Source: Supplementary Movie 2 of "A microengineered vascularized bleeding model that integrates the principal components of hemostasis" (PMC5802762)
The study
The authors grow human endothelial cells to confluence in a microfluidic channel, open a pneumatic valve to tear the cell layer, and perfuse human whole blood while imaging the injury site.

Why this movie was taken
To compare blood from healthy donors given vehicle (panel A, Control, left) or 10 µg/ml eptifibatide, an anti-platelet drug that blocks integrin αIIbβ3 (panel B, Eptifibatide, right). Platelets are labelled with fluorescent anti-CD41. Colours are not separate markers: they map platelet fluorescence intensity on the printed bar, from 0 (dark blue) to about 255 (dark red, saturated). In the paper, the vascular channel (150 µm wide) carries horizontal flow, and blood leaving through the injury flows vertically into a wound channel. Confocal images, 6 per min, played at 24 fps; a clock in seconds is printed at top left. The movie opens with a title card. No scale bar is visible; the endothelial type and shear rate are not stated for this movie.

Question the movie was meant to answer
How does platelet signal change over time and position after injury, and does it differ between the two treatments?

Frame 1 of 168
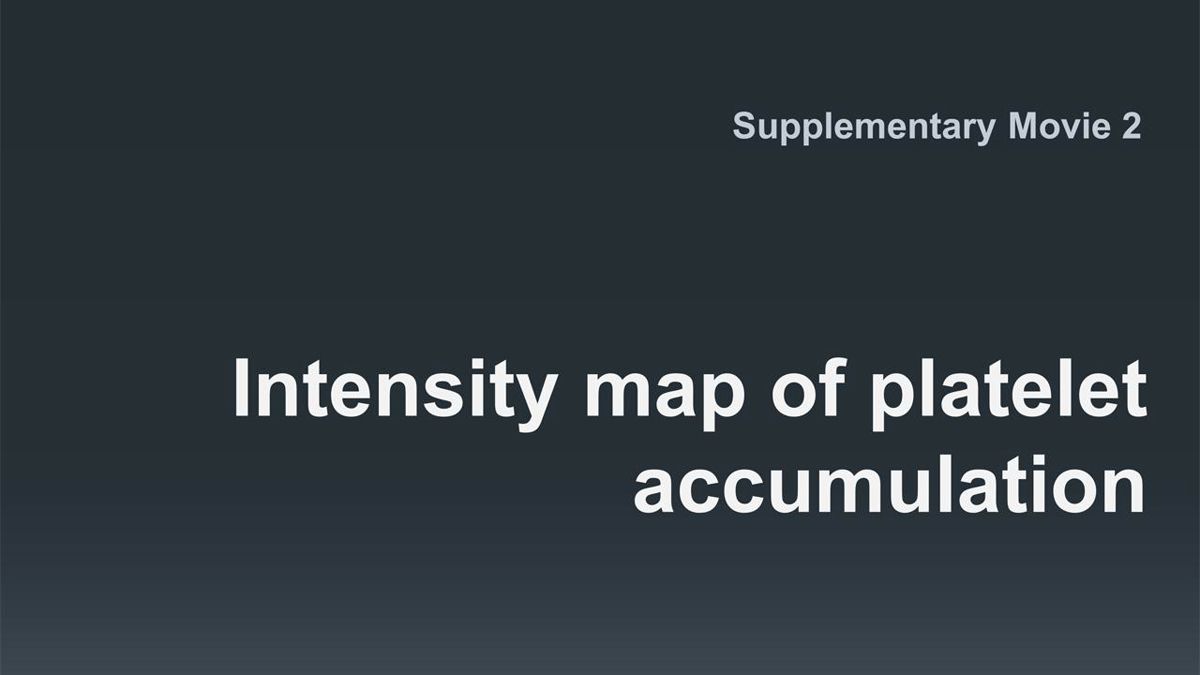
Platelets and endothelium form the system here: human endothelial cells line a small perfused channel, and human whole blood will run over them until the layer is torn and blood escapes into a wound channel. Intact endothelium normally keeps platelets quiet by releasing nitric oxide and prostacyclin and by hiding the matrix beneath it. In other injury models, a breach exposes collagen and von Willebrand factor; platelet GPIb catches von Willebrand factor under flow, GPVI senses collagen, and released ADP and thromboxane, along with thrombin, activate more platelets. Activation switches integrin αIIbβ3 into a high-affinity state, so fibrinogen and von Willebrand factor can bridge one platelet to the next and build a plug.

Eptifibatide occupies that integrin, so it should spare much of the first capture on the wound while weakening platelet-to-platelet cohesion. The comparison therefore asks how much of the build-up depends on αIIbβ3. CD41 is the αIIb subunit itself, carried by resting and activated platelets alike, so its signal will report how many platelets gather, not how activated they are.

This frame is only the title card, announcing platelet accumulation; no blood, vessel or injury is visible, so the starting state of either sample cannot yet be judged.

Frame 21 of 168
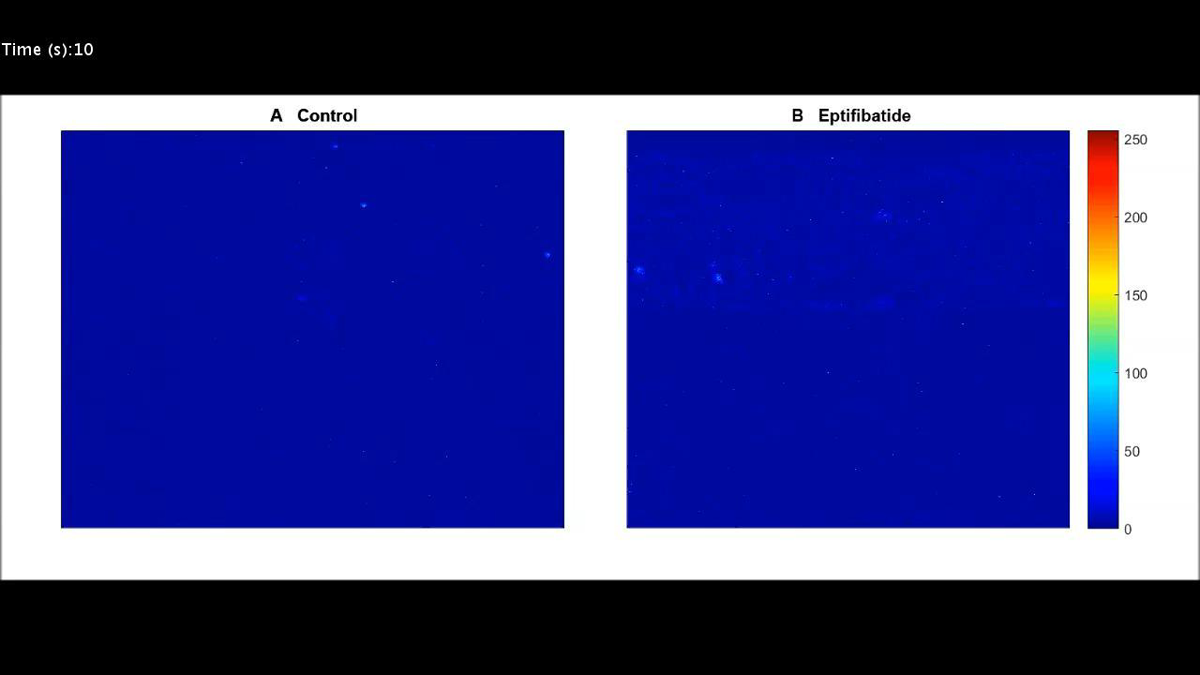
At 10 s by the clock, hardly any platelets have been held in either sample, and CD41 signal sits near the bottom of the scale. Blood may already be flowing, because platelets carried past in the stream would spread their signal too thinly to register; only those that stop, or nearly stop, would show as bright points.

The control has a few isolated spots, probably single platelets or tiny clumps. The eptifibatide sample has a few slightly larger spots within a faint horizontal band, which is probably the vascular channel, with weak signal along the edge nearest the wound channel. Such early sticking would fit GPIb- or collagen-receptor-mediated capture, which does not need αIIbβ3, but a few spots could also be clumps in transit or background.

No plug or clear focus marks the tear yet, and the eptifibatide channel's slightly higher baseline is too small to read as a drug effect.

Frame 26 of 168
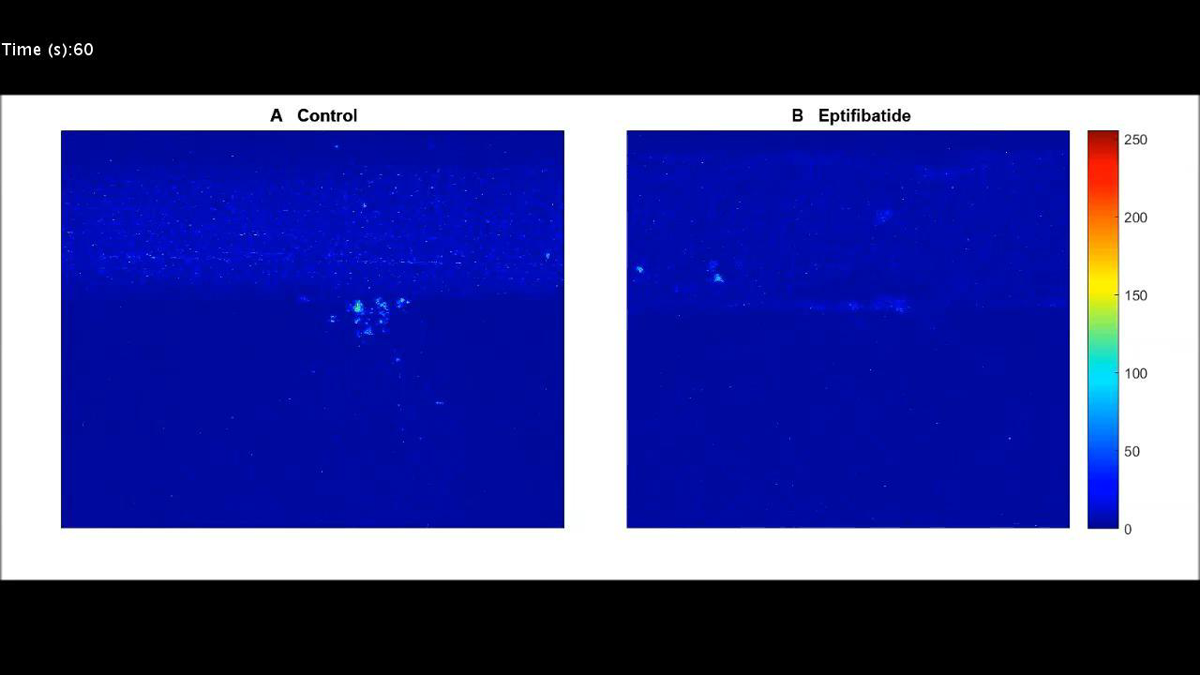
Control platelets have begun collecting at the wound: between 50 and 60 s a cluster of CD41-bright clumps appears just outside the vascular channel, at the mouth of the wound channel, and a few specks trail beyond it along the escape path. In the same interval the channel itself fills with platelet specks and short streaks along the flow, so labelled blood probably arrived, or came into focus, only then. That corrects my suggestion that blood might already be flowing in the control. The cluster's sudden appearance suggests rapid capture on exposed matrix and von Willebrand factor, with αIIbβ3 linking platelets, though preformed clumps or a focus change could contribute.

Eptifibatide-treated platelets gather only weakly, as a thin patch along the channel edge that has brightened slightly since about 30 s, consistent with adhesion that builds little depth. The panels may not share a time of blood arrival, so this difference is not yet a clean drug effect. The older bright spots stayed put in both samples, so they are not clumps in transit.

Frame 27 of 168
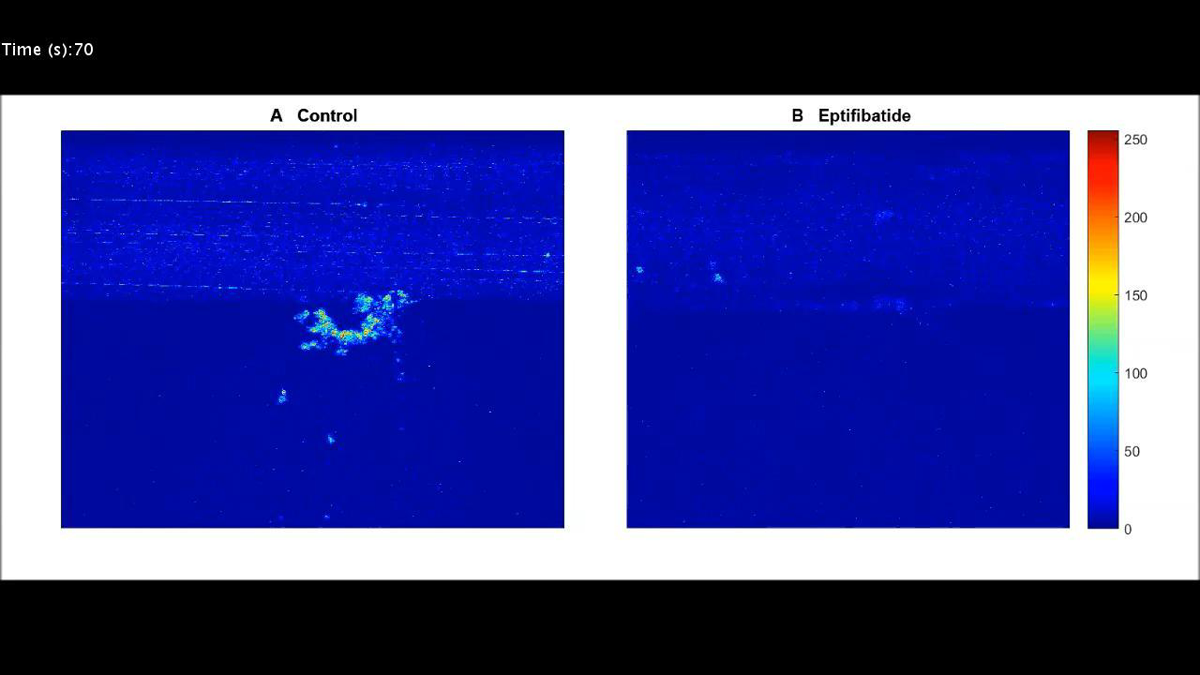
Control platelets are now joining into a cohesive plug: in 10 s the scattered clumps have become a nearly continuous crescent across the wound mouth, its CD41-positive area has grown about twentyfold, and its denser parts have risen from about 70 to 120–140. New platelets must be arriving and staying, since growth extends well beyond the first clumps. In other systems, ADP and thromboxane switch on αIIbβ3 within seconds, which probably drives this recruitment. The crescent is hollow toward the vessel, so escaping blood probably fills a pocket there and deposits platelets along its outer rim. Two new clumps farther down the wound channel may be shed fragments or separate adhesion sites. Streaks along the vessel show platelets still flowing past.

Eptifibatide-treated platelets now speckle their channel slightly more densely, so supply may be beginning there too, but the vessel signal is still below the control's and the edge patch has not brightened. With so little delivered, this wound says nothing yet about how well drug-treated platelets hold together.

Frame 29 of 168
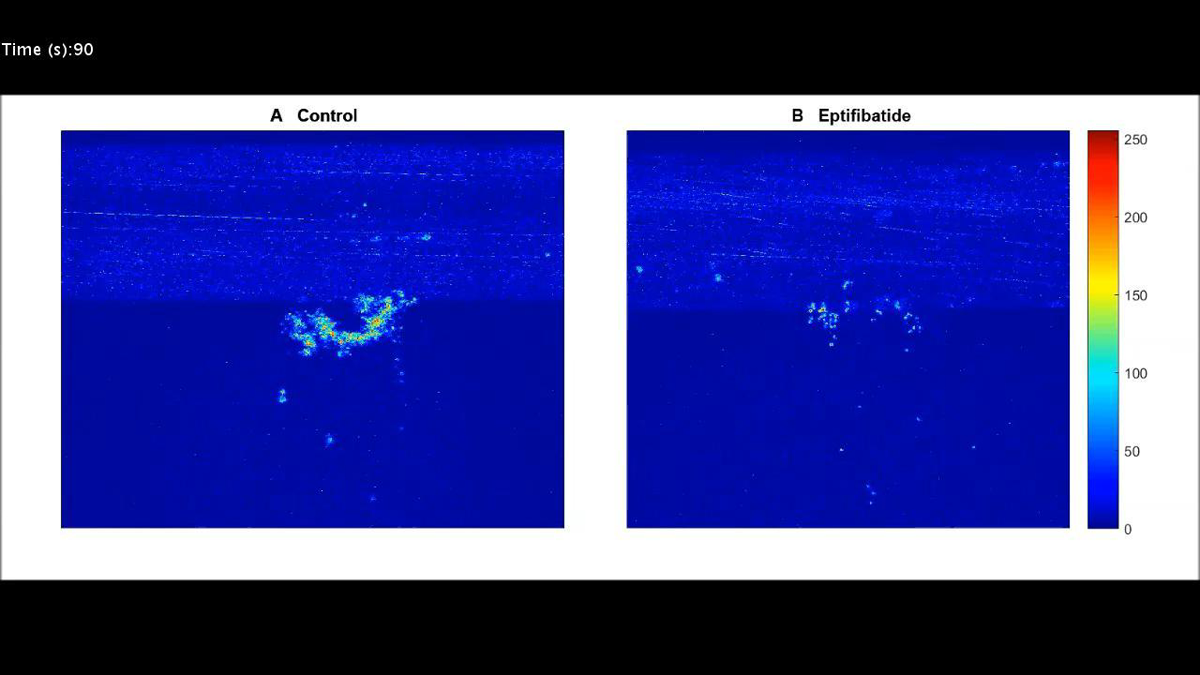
Eptifibatide-treated platelets now stick at the wound: separate CD41-bright clumps appear on either side of the wound mouth, a few specks lie down the wound channel, and flow streaks fill the vessel. The drug image at 80 s repeats the one at 70 s, so this onset falls somewhere between 70 and 90 s. It matches the control's onset at 50–60 s, so labelled blood probably reached this wound some 10–40 s later.

First capture therefore survives the drug, as expected if GPIb and collagen receptors do the catching: on collagen, platelets lacking αIIbβ3 still attach but as a flat layer [PMC10443630]. The clumps remain discrete with a gap between them, but the fair test is whether they merge within the next 10 s, as the control's did.

Control platelets meanwhile consolidate their plug: over 20 s the crescent gains about 40% in area, much less than in its first 10 s, as its arms fill in while its hollow stays open. The distal clumps hold position, so they are firmly attached.

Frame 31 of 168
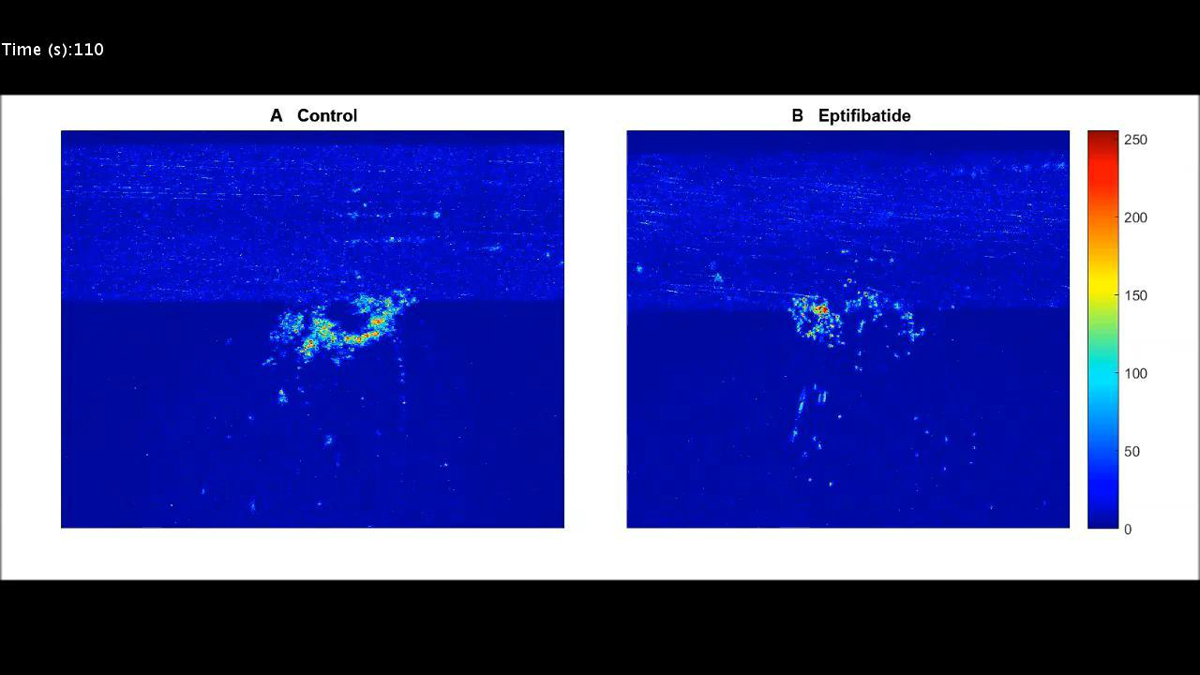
Eptifibatide-treated platelets keep arriving at the wound but have not knitted into a sheet. Between 90 and 100 s their CD41-positive area at the mouth grows about fourfold as many more spots join both flanks, yet they remain granular and separate, whereas the control's clumps merged within 10 s of onset. That would fit weakened αIIbβ3-mediated cohesion, with onset roughly matched. The block looks incomplete or local, because one focus exceeds about 200, though platelets piled by flow could also overlap there. Elongated streaks lie along the escape path down the wound channel, so they are probably platelets carried out with the blood, possibly strands. The drug panel repeats its 100 s image at 110 s, so neither attachment nor a slowing can be judged yet.

Control platelets add more slowly: the crescent gains about a fifth in area, with a denser rim, an extending outer fringe and the pocket still visible. A line of specks below one arm has held its place since 60 s, so it is an attached deposit, while other new specks and faint streaks suggest that some blood still leaks past. In the control vessel, short rows of platelets appear along the flow.

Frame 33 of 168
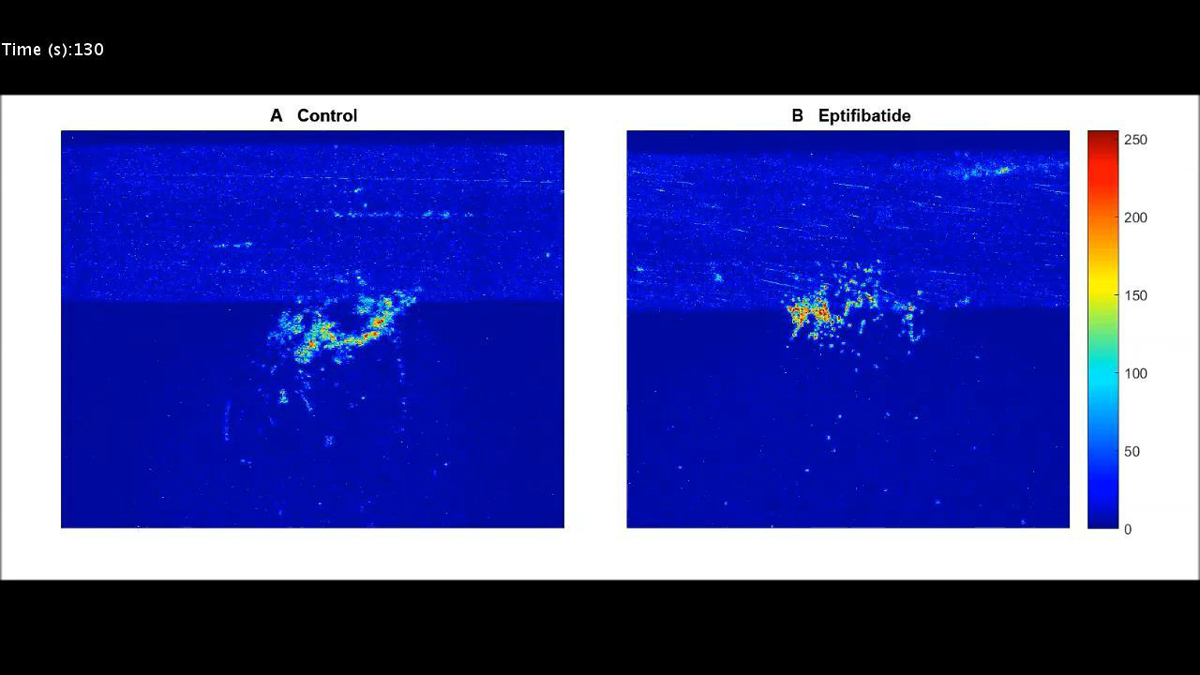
Eptifibatide-treated platelets now pack at one flank of the wound. Between 110 and 130 s, CD41 there rises from one bright focus to a broad patch, with the part above 200 growing about fivefold to roughly a tenth of the flank, more than anywhere in the control plug. Drug-treated platelets can therefore knit together locally, more slowly than in the control, probably through residual αIIbβ3 or von Willebrand factor–GPIb bridging, though stacking by flow could contribute. Across the rest of the mouth they stay granular, spreading toward the vessel lumen without bridging the gaps.

The elongated streaks down this wound channel are gone at 120 s, so they were platelets in transit or very weakly held. A diffuse CD41 patch also grows on the vessel wall opposite the wound, so some accumulation occurs away from the tear.

Control platelets add only about 10% to the crescent, with its pocket still open. Two faint streaks cross the wound channel at 130 s and are absent at 140 s, so some platelets are still escaping past the plug. A few more small deposits catch in rows inside the control vessel.

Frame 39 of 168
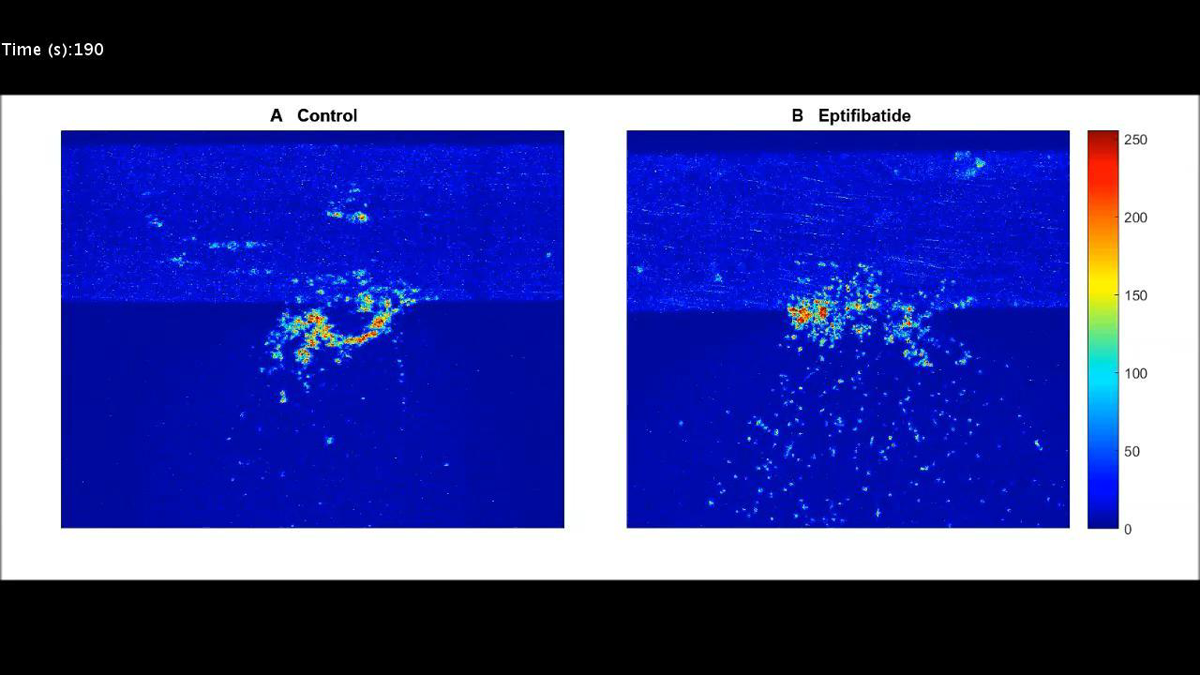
Eptifibatide-treated platelets still fail to seal the wound: between 130 and 190 s, many single CD41 spots and small clumps fan out into the wound channel, joined from 140 s by streaks radiating from the mouth. Escaping blood is probably carrying platelets through or off a loose deposit, with some sticking downstream; weak αIIbβ3 bridging would explain this. Capture continues all the same: the second flank fills with clumps from 140 s and extends outward, while the mouth between the flanks stays granular and the dense first flank hardly spreads.

Control platelets hold their crescent with modest outward growth, about 15% in area, while its core above 150 roughly triples, so platelets are now added or packed mainly inside the existing outline. Streaks beyond it are few and faint, the last at about 170 s, and far fewer specks lie there than in the drug sample. This suggests that platelets have nearly stopped escaping past a more cohesive plug, though unlabelled plasma and red cells could still leak. Small aggregates also brighten inside the control vessel.

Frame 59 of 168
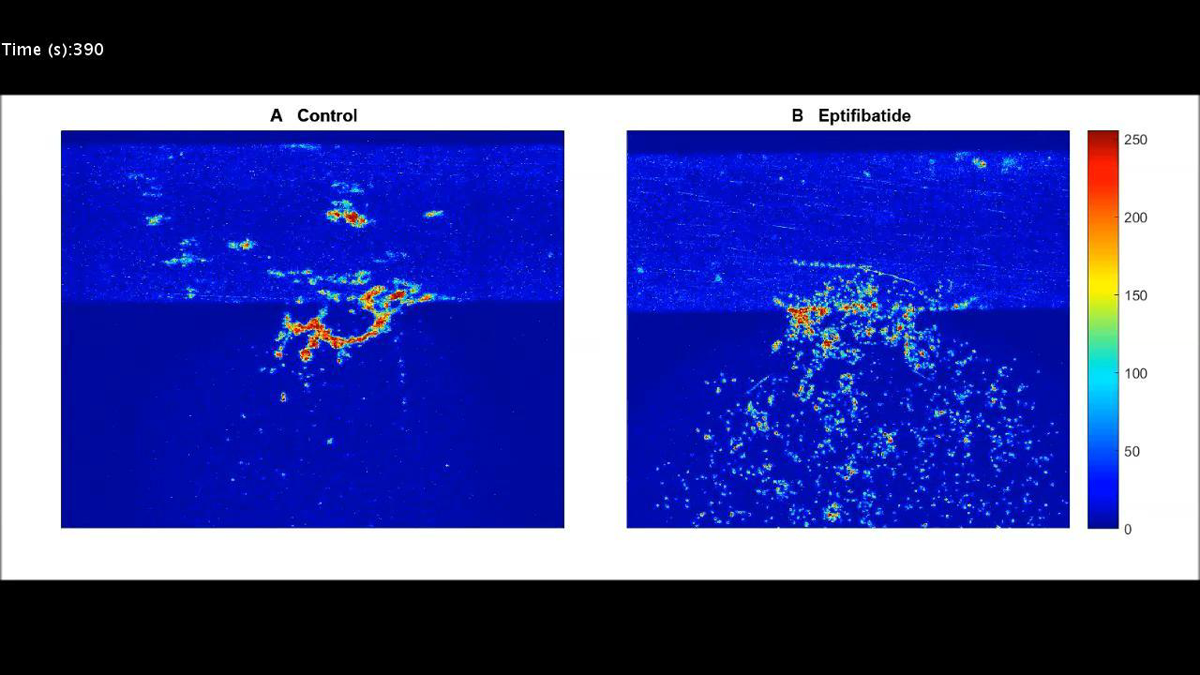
Eptifibatide-treated platelets are still escaping and sticking far beyond the wound. From 190 to 390 s the CD41 fan in the wound channel covers about six times more area, many spots hold their place, and some grow into small clusters, so these platelets are attached and recruiting neighbours. Brief streaks among them show that platelets still leave with escaping blood. Partial αIIbβ3 function or von Willebrand factor could support such clusters. The mouth deposit also brightens but stays porous. A row of platelets on its lumen side is lost at about 200 s and re-forms by 290 s as a thread along the flow, then keeps its length, perhaps held on von Willebrand factor or fibrin.

Control platelets consolidate instead: the crescent loses only about 7% of its area, while its dim fringe shrinks by a third and its part above 150 more than doubles, without shifting as a whole. Platelet contraction or added platelets could each do this. No streaks and hardly any new specks appear beyond it, consistent with little platelet escape. Luminal aggregates roughly triple in area, so growth is moving into the vessel.

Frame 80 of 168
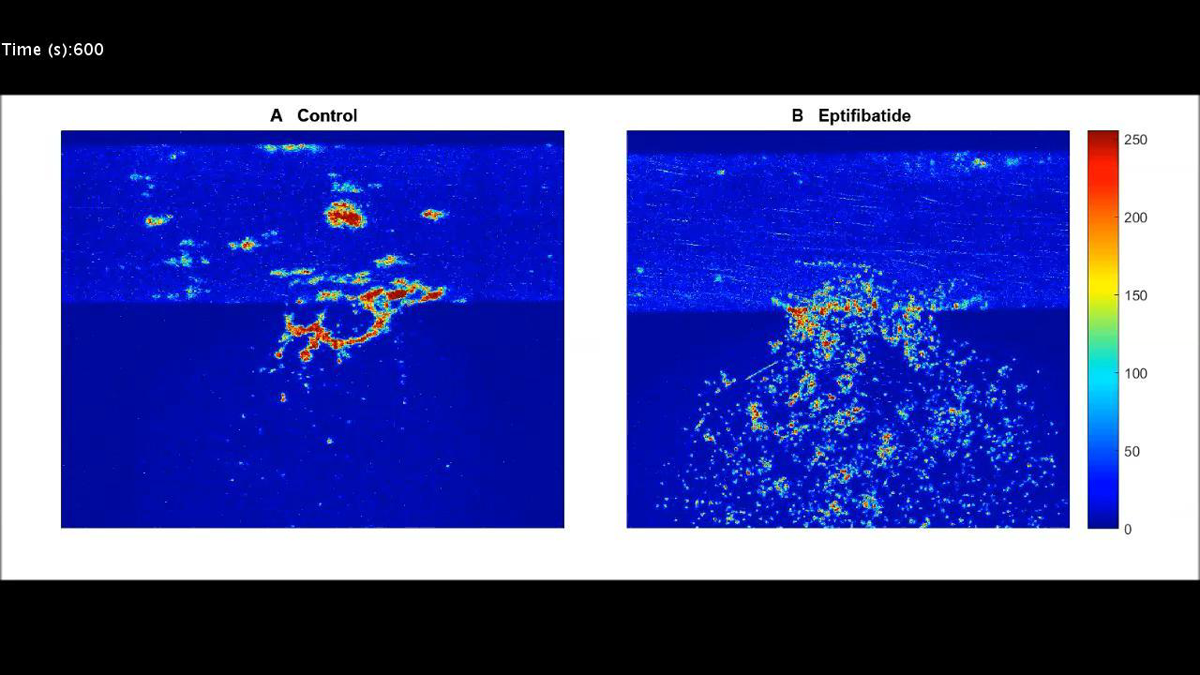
Eptifibatide-treated platelets still have not stopped the leak by 600 s: streaks keep crossing the wound channel throughout 390–600 s, so platelets are still being carried out with blood. The fan of attached platelets nearly doubles in area, and several clusters within it enlarge in place to CD41 levels of 200 or more. These platelets can therefore recruit neighbours, perhaps through residual αIIbβ3 or von Willebrand factor, but their clusters stay separate. At the mouth, clumps brighten into a more continuous row along the vessel edge, while the deposit beyond remains porous. The lumen-side thread holds its length; a streak that ran on from its end at 390 s has gone, so that was a passing aggregate.

Control platelets keep the crescent's outline and add almost nothing beyond it, as expected if the plug limits escape. Growth continues on the vessel side instead: the arm along the wall, probably its downstream end, thickens, the largest luminal aggregate becomes broad and saturated, and luminal deposits together double in area. Platelets are thus still being delivered and captured, so the plug's steady outline does not mean supply has stopped.

